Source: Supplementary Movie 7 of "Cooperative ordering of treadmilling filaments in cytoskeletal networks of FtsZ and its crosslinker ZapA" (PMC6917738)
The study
The authors rebuild part of the bacterial division machinery without cells. Purified FtsZ (a tubulin homologue that forms treadmilling filaments) and its membrane anchor FtsA are placed on a supported lipid bilayer with ATP and GTP and filmed by TIRF microscopy. They test what the FtsZ-binding protein ZapA does to the filaments.

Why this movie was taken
To look at labelled ZapA (ZapA-Cy5) on FtsZ bundles (Alexa488-FtsZ). Consecutive frames are subtracted, so static objects vanish and spots mark places where intensity changed. Left, raw fluorescence (grey); middle, raw image with spots overlaid; right, spots alone. The movie description says cyan is growing and magenta shrinking ends of ZapA on FtsZ bundles; the related figure instead uses cyan for FtsZ growth and magenta for ZapA growth. Which applies, and which protein the grey image shows, is not certain. The ZapA concentration is not stated for this movie. The clock runs from 0.00 to 2.97 min over 100 frames, about 1.8 s apart. Scale bar 10 µm.

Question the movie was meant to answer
How does the ZapA signal on FtsZ bundles change over time, and how does it compare with the dynamics of FtsZ filaments?

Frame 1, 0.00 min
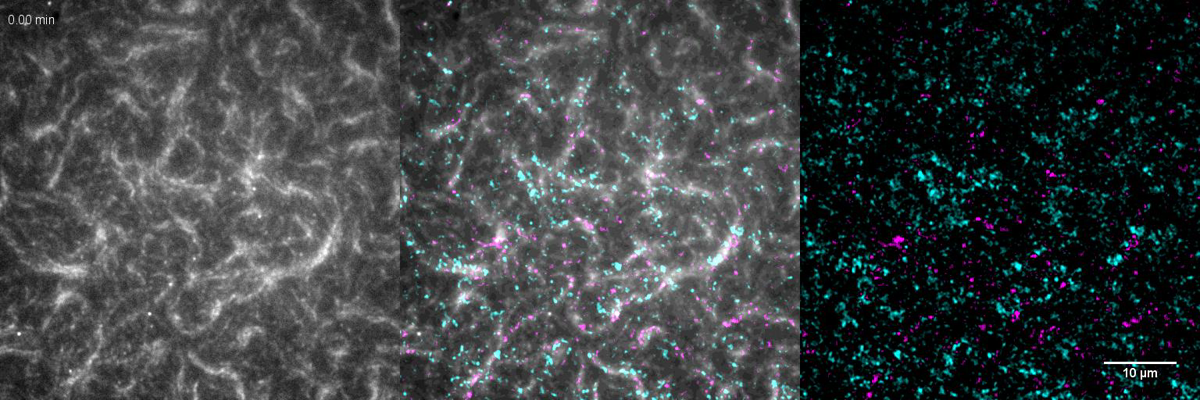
FtsA, a peripheral membrane protein, recruits FtsZ filaments to the supported bilayer, and ZapA decorates them. From other work, FtsZ adds GTP-bound subunits at one end of a filament and, after hydrolysis, loses them at the other, so the polymer treadmills while each subunit stays in place. ZapA forms a dumbbell-like tetramer whose two ends bind FtsZ, tethering filaments like the rungs of a ladder (PMC12216130). If ZapA binds only transiently, its pattern should gain and lose signal along with the FtsZ beneath it; if it binds tightly, it could stabilise the lattice and slow turnover.

The grey signal is ZapA: it matches the ZapA-Cy5 channel, not the FtsZ channel, of the companion two-colour movie of this same field. The network is already assembled: curved, branching bundles many micrometres long cross the membrane, some closing into loops a few micrometres wide, over a haze that probably holds thinner filaments and unresolved protein. The scarcer spots fall where ZapA signal is rising and the more numerous ones where it is falling, the reverse of the movie description, so both classes report ZapA alone. They lie along bundles and between them, so ZapA changes at many scattered sites rather than at a single front. The excess of loss spots need not mean net loss, because weak losses may be marked more readily than weak gains.

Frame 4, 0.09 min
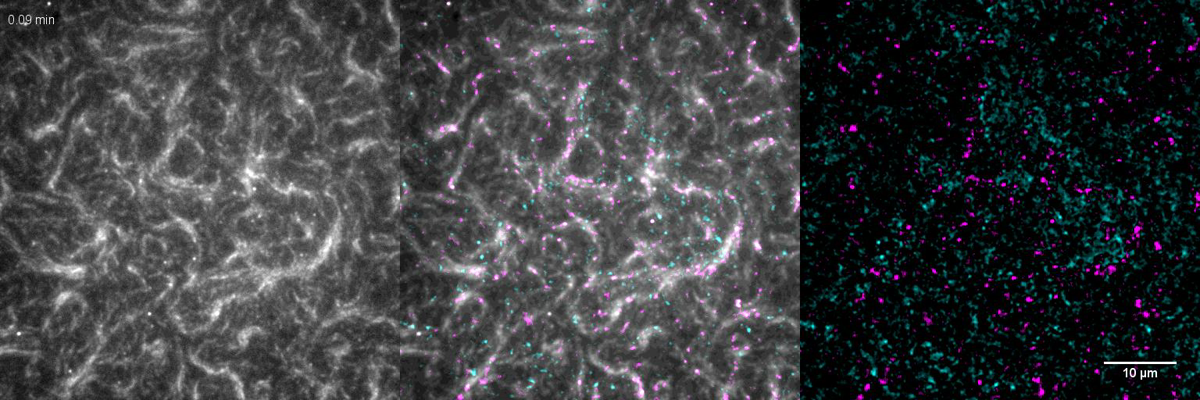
The bundle architecture holds, and most of the apparent ZapA change in these 5.4 s comes from improving focus rather than from binding. The bundles sharpen while the haze dims, and in the companion movie the FtsZ pattern sharpens in the same seconds, as expected of the focal plane and not of ZapA alone. Loss spots accordingly fade into a faint, diffuse pattern over the haze, falling from about 4% to about 1% of the field, while gain spots double and line up along bundles, including the loop's lower edge and the large arc.

The main arcs, branch points and loop keep their places. In other reconstitutions FtsZ filaments advance at about 30-60 nm/s (PMC5979038), so they would move only a few tenths of a micrometre here, too little to displace a bundle visibly. Some clusters persist for several seconds near the same place, but each grey image blends about 9 s of ZapA signal, which prolongs them. Neither direction of travel nor ZapA residence time can be read yet.

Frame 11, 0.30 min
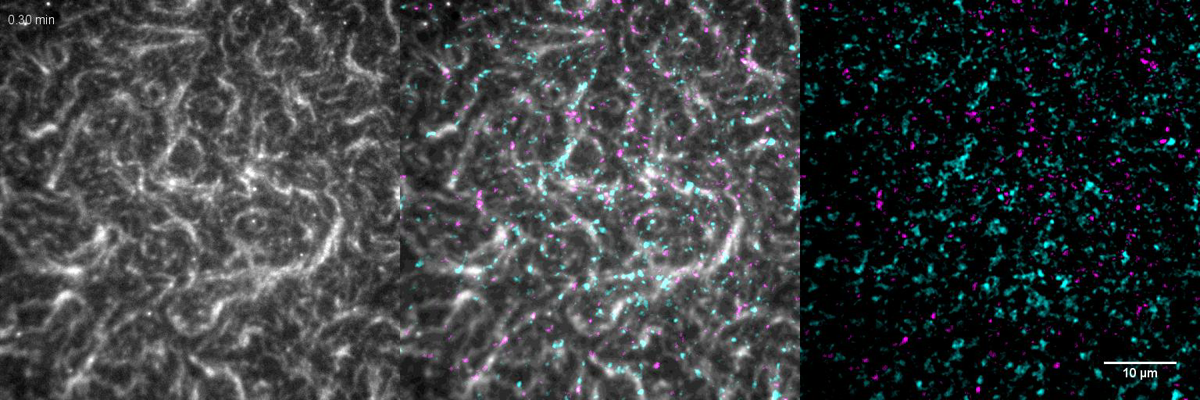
Individual bundle stretches now gain and then lose ZapA while the bundles themselves stay put, as expected if the protein turns over on a standing scaffold. Along the bundle on one side of the small loop, gain spots mark the first few seconds and that stretch brightens to a peak at about 0.2 min. Loss spots then form a continuous patch there by 0.27-0.30 min and the stretch begins to dim. A rise and fall within about 10 s could come from ZapA binding and leaving or from filaments moving through, and the improving focus will have exaggerated the rise.

Loss spots have returned across the whole field as the haze darkens by a roughly uniform amount, probably through bleaching or less unbound ZapA, since treadmilling in separate bundles has no obvious reason to swing together. Overall sharpness levels off by about 0.2 min, so focus no longer explains much of the change, although the lower-left bundles are slightly softer than the rest. Clusters last a few seconds, and none traces a clear path.

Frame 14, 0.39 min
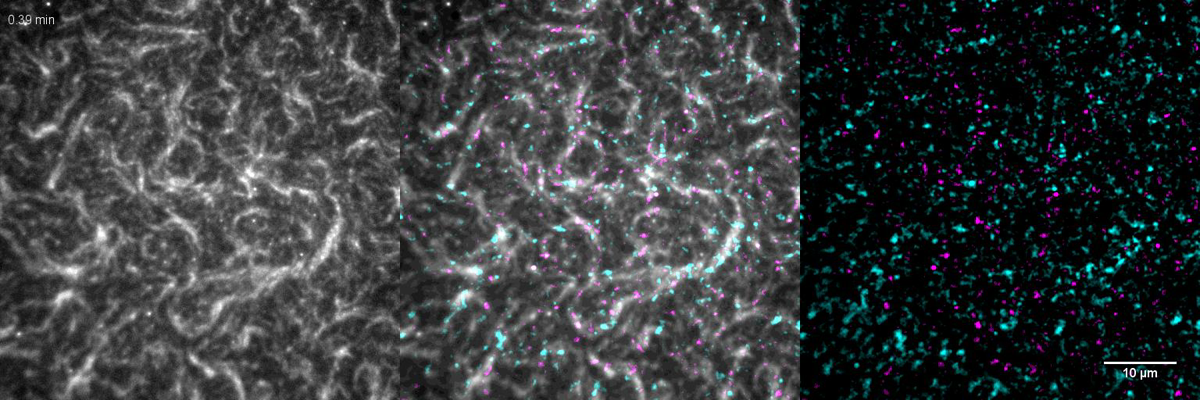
ZapA loss now shifts between bundles: the loss patch beside the small loop dies away while a new one builds on the large arc, and both bundles keep their shape. The loop's patch lasts until about 0.33 min, breaks up, and is nearly gone by 0.39 min, while gain spots gather just above it on the same bundle. The arc reaches its brightest at about 0.33 min and is starting to dim by 0.39 min, when loss spots line much of it. ZapA is therefore leaving one stretch as loss stops at another.

Because these bundles change out of step, a uniform brightness change cannot explain everything, though slightly uneven focus may contribute. Local exchange of ZapA, the arrival and departure of overlapping filaments, or both would give this pattern. Several gain spots stay in place for 2-4 s. At typical treadmilling speeds they would move only about 0.1-0.2 µm, so this neither shows a stable ZapA pool nor rules out treadmilling.

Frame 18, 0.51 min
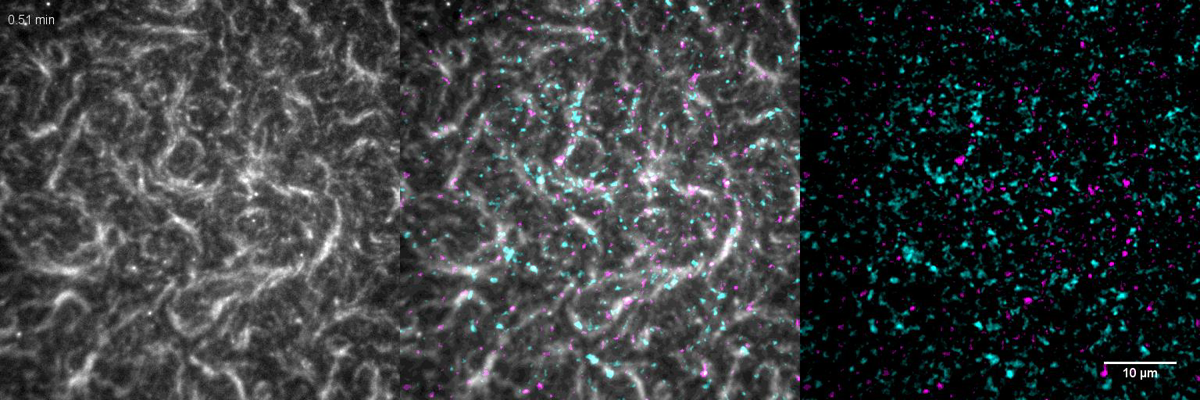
ZapA loss keeps migrating between standing bundles: the large arc, lined with loss spots at 0.39 min, dims by about 5% until about 0.45 min, then sheds most of that patch and begins to recover by 0.51 min, with scattered gain spots on it. Meanwhile loss spots build along the bundle running into the small loop and beside the loop's lower edge, with little net dimming there so far. Neither bundle changes course. ZapA signal thus falls and starts to rise again on the same stretch within roughly 10 s, as expected if ZapA exchanges quickly on the polymer or follows its turnover.

Loss spots also thin across the lower-left bundles and concentrate nearer the field's centre. Treadmilling would not obviously organise a change that broad, so slightly uneven focus probably contributes to the shift. A few spots show both classes side by side, possibly adjacent gain and loss, but none traces a clear path.

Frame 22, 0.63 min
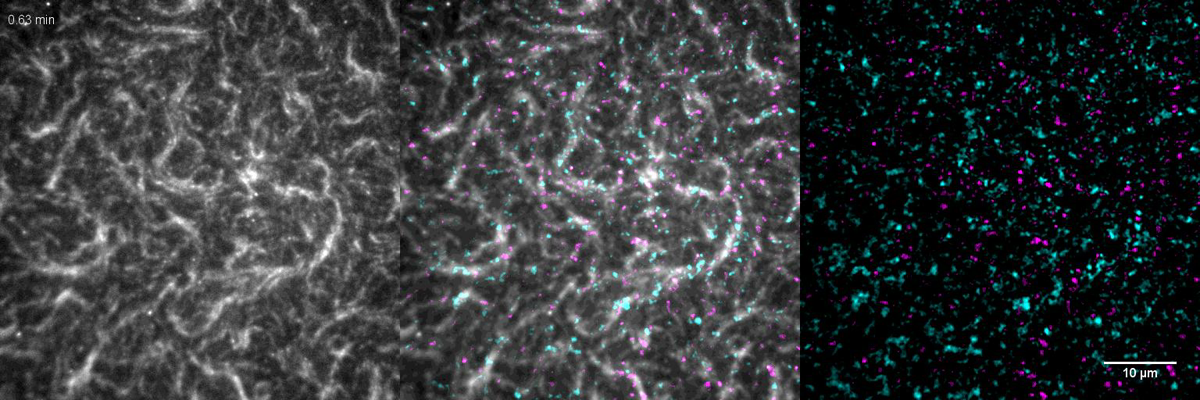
ZapA accumulates at the central junction and on the arc's upper bend while other stretches turn over with little net change. Gain spots collect on the upper bend at 0.54-0.60 min and on the junction at about the same time, and by 0.63 min the bend is about 12% brighter relative to its surroundings and the junction's core about 11% brighter. Such sites probably collect overlapping filaments, each bringing binding sites for ZapA.

Loss spots beside the loop break up by about 0.57 min as others gather on the arc's lower limb and persist to 0.63 min. The loop and the limb nevertheless end about as bright as they began, so gain elsewhere along them probably offsets the loss. Separate stretches of one bundle thus turn over independently, probably because many overlapping filaments contribute. Some clusters stay fixed for 2-4 s, and none shows a direction of travel by eye.

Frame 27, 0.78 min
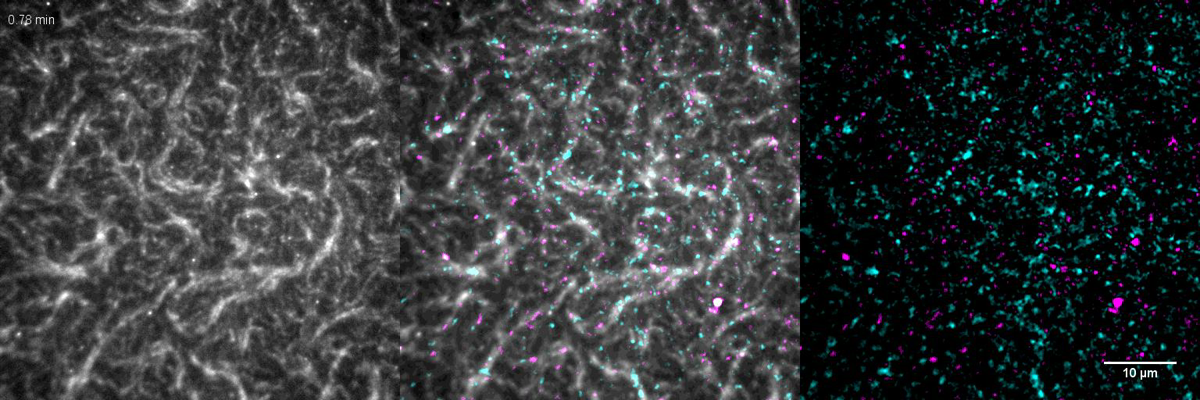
The network keeps its layout while ZapA is redistributed within it, and the bright junction at its centre loses signal. Loss spots cluster on this junction at about 0.66-0.72 min and then disperse, and by 0.78 min the junction's core is about 7% dimmer, though its branches still meet there. The bundle at the side of the small loop also dims by about 10%. Gain spots line the lower limb of the large arc at about 0.69-0.72 min. By 0.78 min they dot the long diagonal bundle at the lower left, which looks somewhat more continuous than before.

The junction probably holds many overlapping filaments, so its dimming could reflect filaments leaving, ZapA release, or both. Overall sharpness is steady here, so defocus is an unlikely cause.

A compact, intense gain spot appears below the arc by about 0.72-0.75 min, and a small bright particle is visible there in the ZapA signal by 0.78 min. Its abrupt onset away from any bundle suggests an aggregate landing rather than filament growth.

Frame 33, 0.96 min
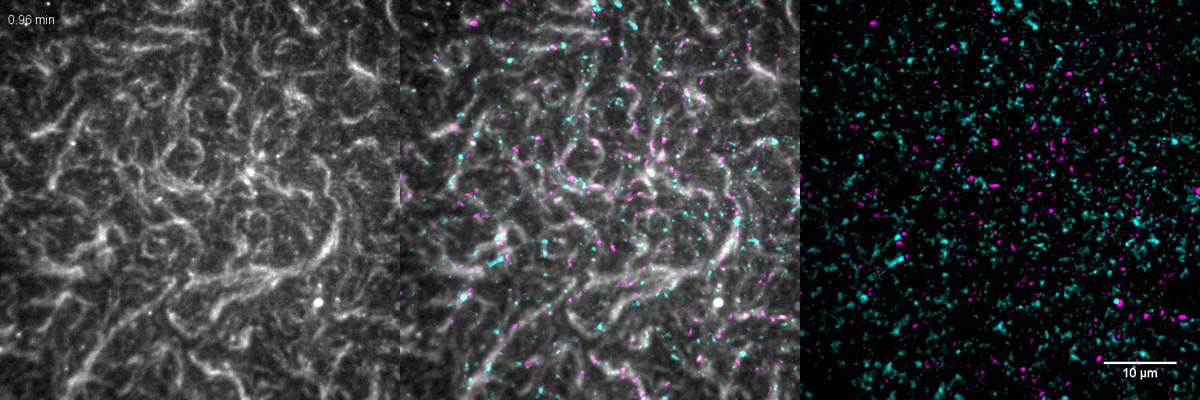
ZapA is being gained and lost on a network that keeps its layout, and several sites rebuild. The compact particle below the large arc, probably an aggregate, brightens from 0.78 min to about 0.93 min under gain spots, and a smaller speck appears just above it. The blending of several seconds into each image makes this arrival look more gradual than it probably was. As the particle steadies, both classes sit side by side on it, as expected if it shifts slightly.

The short bundle near the upper-right edge gains about 14% after gain spots line it at 0.87-0.90 min, so ZapA, or filaments carrying it, accumulated there. The central junction dims a little further to about 0.84 min and then recovers part of its brightness, so its loss was partly reversible. The small loop's outline is at its faintest at about 0.87 min before it too begins to recover. The haze darkens while bundle sharpness stays level, so loose ZapA leaving the membrane, or bleaching of the haze, fits better than improving focus.

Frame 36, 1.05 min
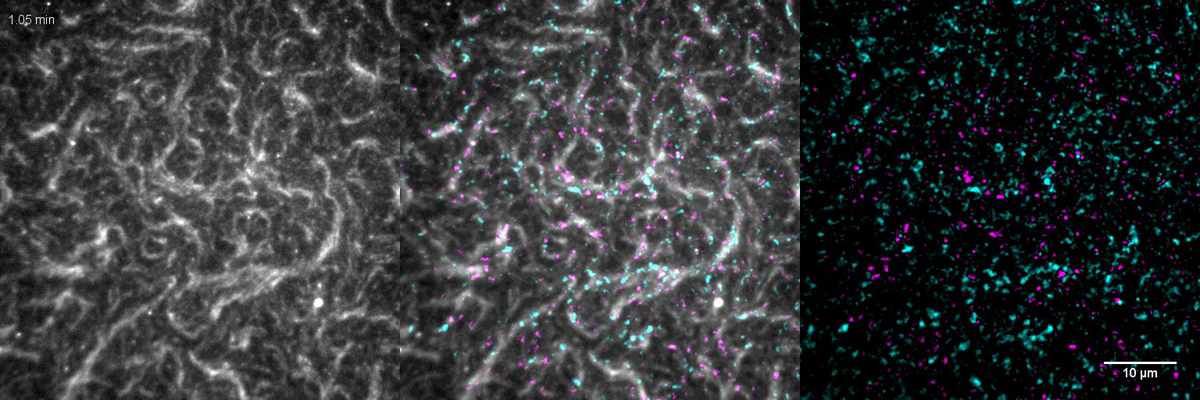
The standing network continues to exchange ZapA, and the central junction is losing signal again. Loss spots gather on the junction from about 0.99 min and persist to 1.05 min, while its core dims by about 8% and its branches stay connected. The repeated fading and recovery suggest that overlapping filaments, or the ZapA on them, come and go there while the crossing survives. Focus is steady, so it is an unlikely cause.

Loss spots also line the broad bundle at the large arc's lower limb by 1.02-1.05 min, without obvious thinning. Gain spots stay beside the small loop's lower edge for about 5 s, suggesting sustained local gain.

On the compact particle, the two classes swap sides by 1.05 min, so it probably rattles in place by about 0.1 µm. The rest of the field moves about ten times less between frames, so adjacent gain and loss on bundles is not a product of stage wobble and could mark filaments advancing, though no single spot traces a path.

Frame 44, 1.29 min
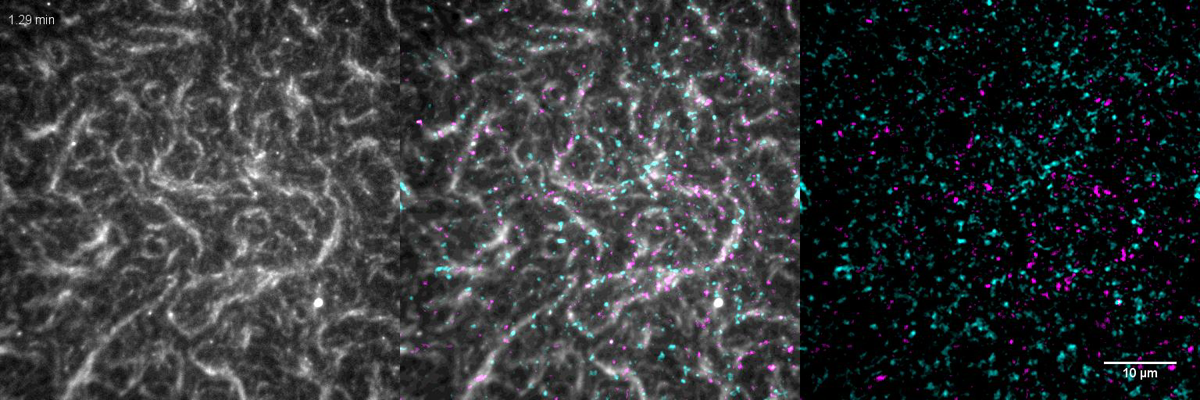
The standing network is still exchanging ZapA, and some stretches switch from loss to gain. Loss spots cover the large arc's lower limb until about 1.14 min, then break up. Gain spots gather there by 1.26 min and extend along the arc by 1.29 min. The arc's midsection follows: it dims to a minimum at about 1.23 min and then begins to brighten, keeping its course throughout, so its ZapA turns over without the bundle dissolving. The bright bundle at the far left does the reverse: gain spots at 1.05 min give way to a loss patch by 1.26 min, and it dims by about 10% from its peak at about 1.17 min.

The short oblique bundle beside the small loop lengthens after gain spots lined it at 1.05 min and stands out as a continuous strand by about 1.20 min, probably through filament recruitment or alignment.

The compact particle's spots keep changing orientation, as expected if it rattles in place. ZapA residence time cannot be read from these changes.

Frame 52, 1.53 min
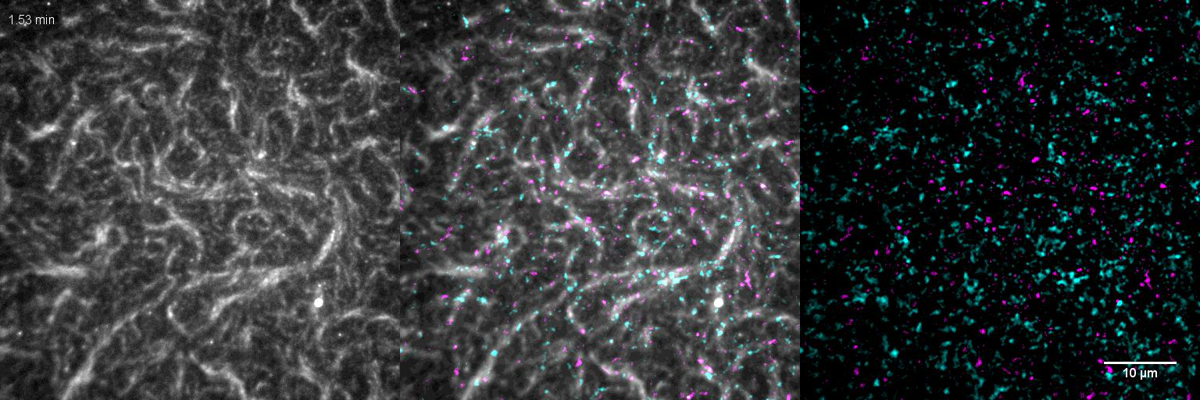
Some bundles are now being remodelled as well as exchanging ZapA, so the scaffold is less fixed than the first minute suggested. The large arc's lower side, where gain spots gathered at 1.29 min, stays bright and its midsection gains about 6%. Its upper bend is covered by loss spots at about 1.41-1.44 min and by 1.53 min looks fainter and split into finer strands. The central junction's core loses about 9% after loss spots cover it at about 1.44 min. At the far left, the bright oblique bundle bordered by loss spots at 1.29 min shrinks to a compact remnant. Filaments are probably leaving or separating there faster than new growth and ZapA cross-linking replace them, although ZapA alone could also be leaving.

On the broad lower limb, gain gives way to loss patches by about 1.38-1.44 min and its brightest segment dims after about 1.35 min, yet the bundle survives, narrower and crisper. Overall sharpness is unchanged, so tighter packing or departure of loose filaments is more likely than better focus.

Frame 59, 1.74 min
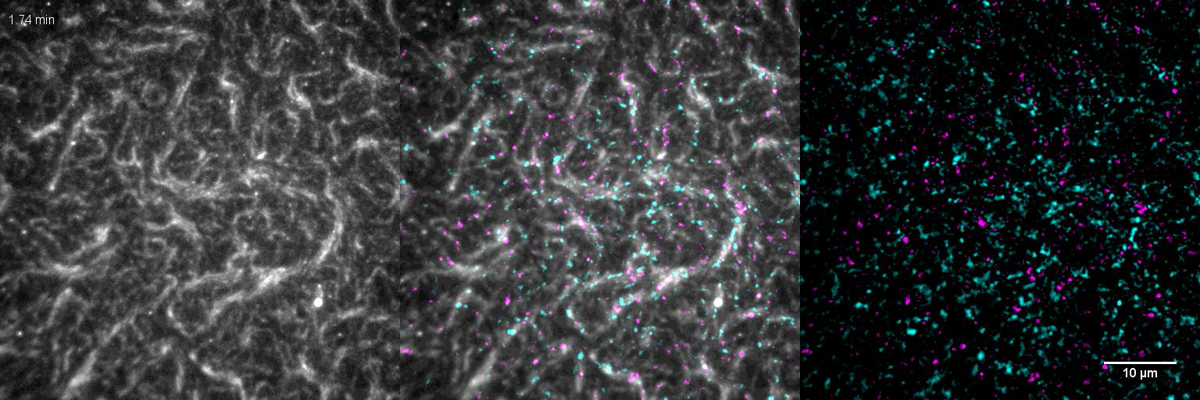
The network is being partly rewired, with some links fading while others strengthen. The small loop carries a ring of loss spots at 1.53 min, and by 1.74 min it has opened at its top while both sides remain. The bundle from the central junction toward the arc's upper bend dims by about 9% after loss spots gather on it at about 1.68-1.71 min. Gain spots collect on the lower limb from about 1.59 min and persist in patches to 1.71 min, and a segment there becomes about 9% brighter. Gain spots also line part of the long diagonal bundle at about 1.62 min, yet that bundle looks less continuous by 1.74 min, so gain there was brief or offset by loss.

The arc's upper bend again reads as one curved strand, though still dim. The far-left remnant has re-extended into an oblique bundle without regaining its brightness, so its ZapA was spread along a strand rather than restored. Surviving filaments probably guide such rearrangement, perhaps with ZapA realigning them.

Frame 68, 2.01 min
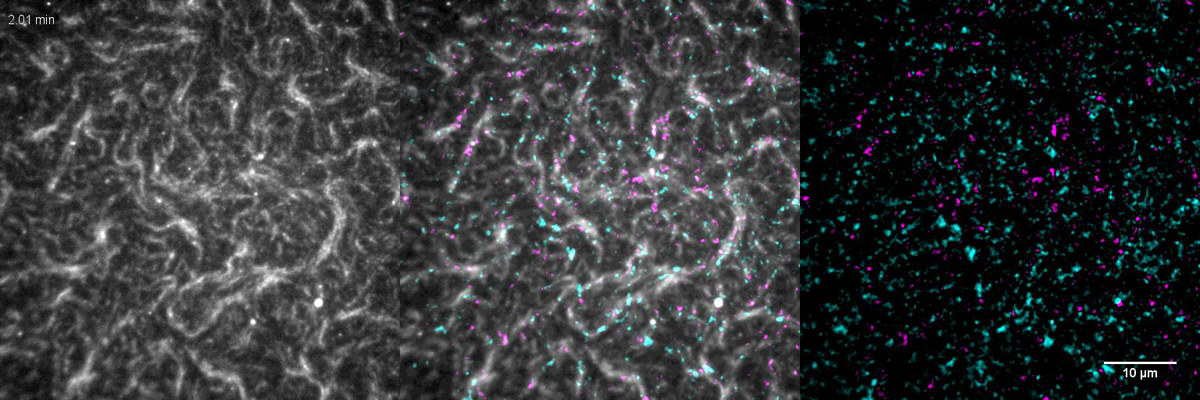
The network keeps trading ZapA between bundles, and a second compact particle arrives. Gain spots sit below the lower limb from about 1.80 to 1.92 min, and a bright particle, probably another aggregate landing on the membrane, becomes visible there from about 1.86 min and stays after the spot fades.

Loss spots cover the bright segment of the lower limb at about 1.83-1.86 min, and by 2.01 min that segment is about 8% below its peak and thinner, so its gain at 1.74 min did not last. The arc does the opposite: its upper part gains about 9% and its dim upper bend starts to recover. A short curved bundle left of the arc's interior, marked by gain spots at 1.74 min, also stands out more. Filaments probably accumulated or aligned there, perhaps through ZapA, while others left the limb.

The small loop is closing again. The link to the arc's upper bend remains faint, and gain spots have begun to cluster around and above the central junction. No single spot traces a path.

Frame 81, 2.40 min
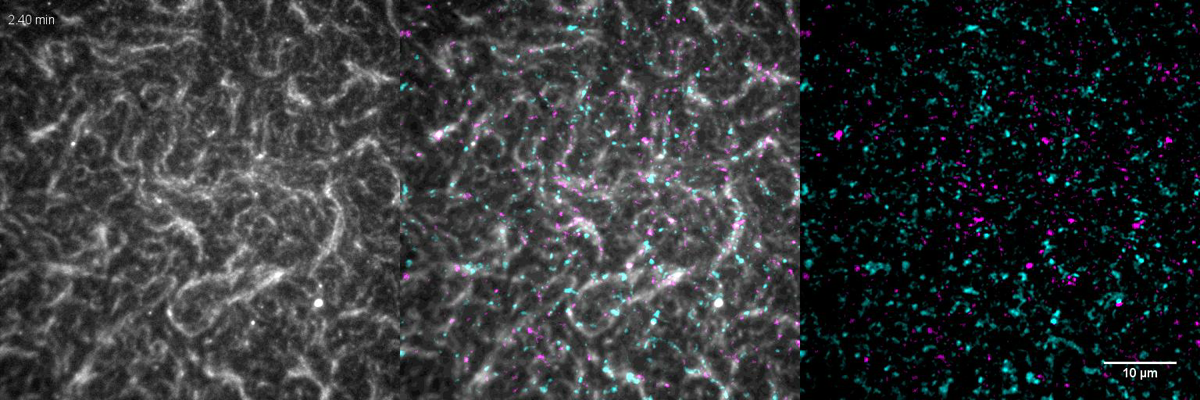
The network is still being rewired, and the lower limb shows how a bundle can lose ZapA and then regain it along the same path. Gain spots cluster on the limb at about 2.13 min and reach its lower strand by 2.22 min. By 2.40 min its far segment is bright again and the limb has resolved into a narrow hairpin, so the dimming at 2.01 min was reversible. Loss spots had covered the hairpin's interior at about 2.07 min. With sharpness steady, loose filaments probably left the gap or were drawn into the strands, perhaps by ZapA cross-linking.

The link from the central junction to the arc's upper bend is visible again, as the gain spots around the junction suggested, and the bend itself has brightened. Loss spots return to the junction at about 2.31-2.37 min, and its core ends about 9% dimmer.

The second particle begins to dim at about 2.37 min, perhaps through detachment or bleaching. Spots still trace no path by eye.

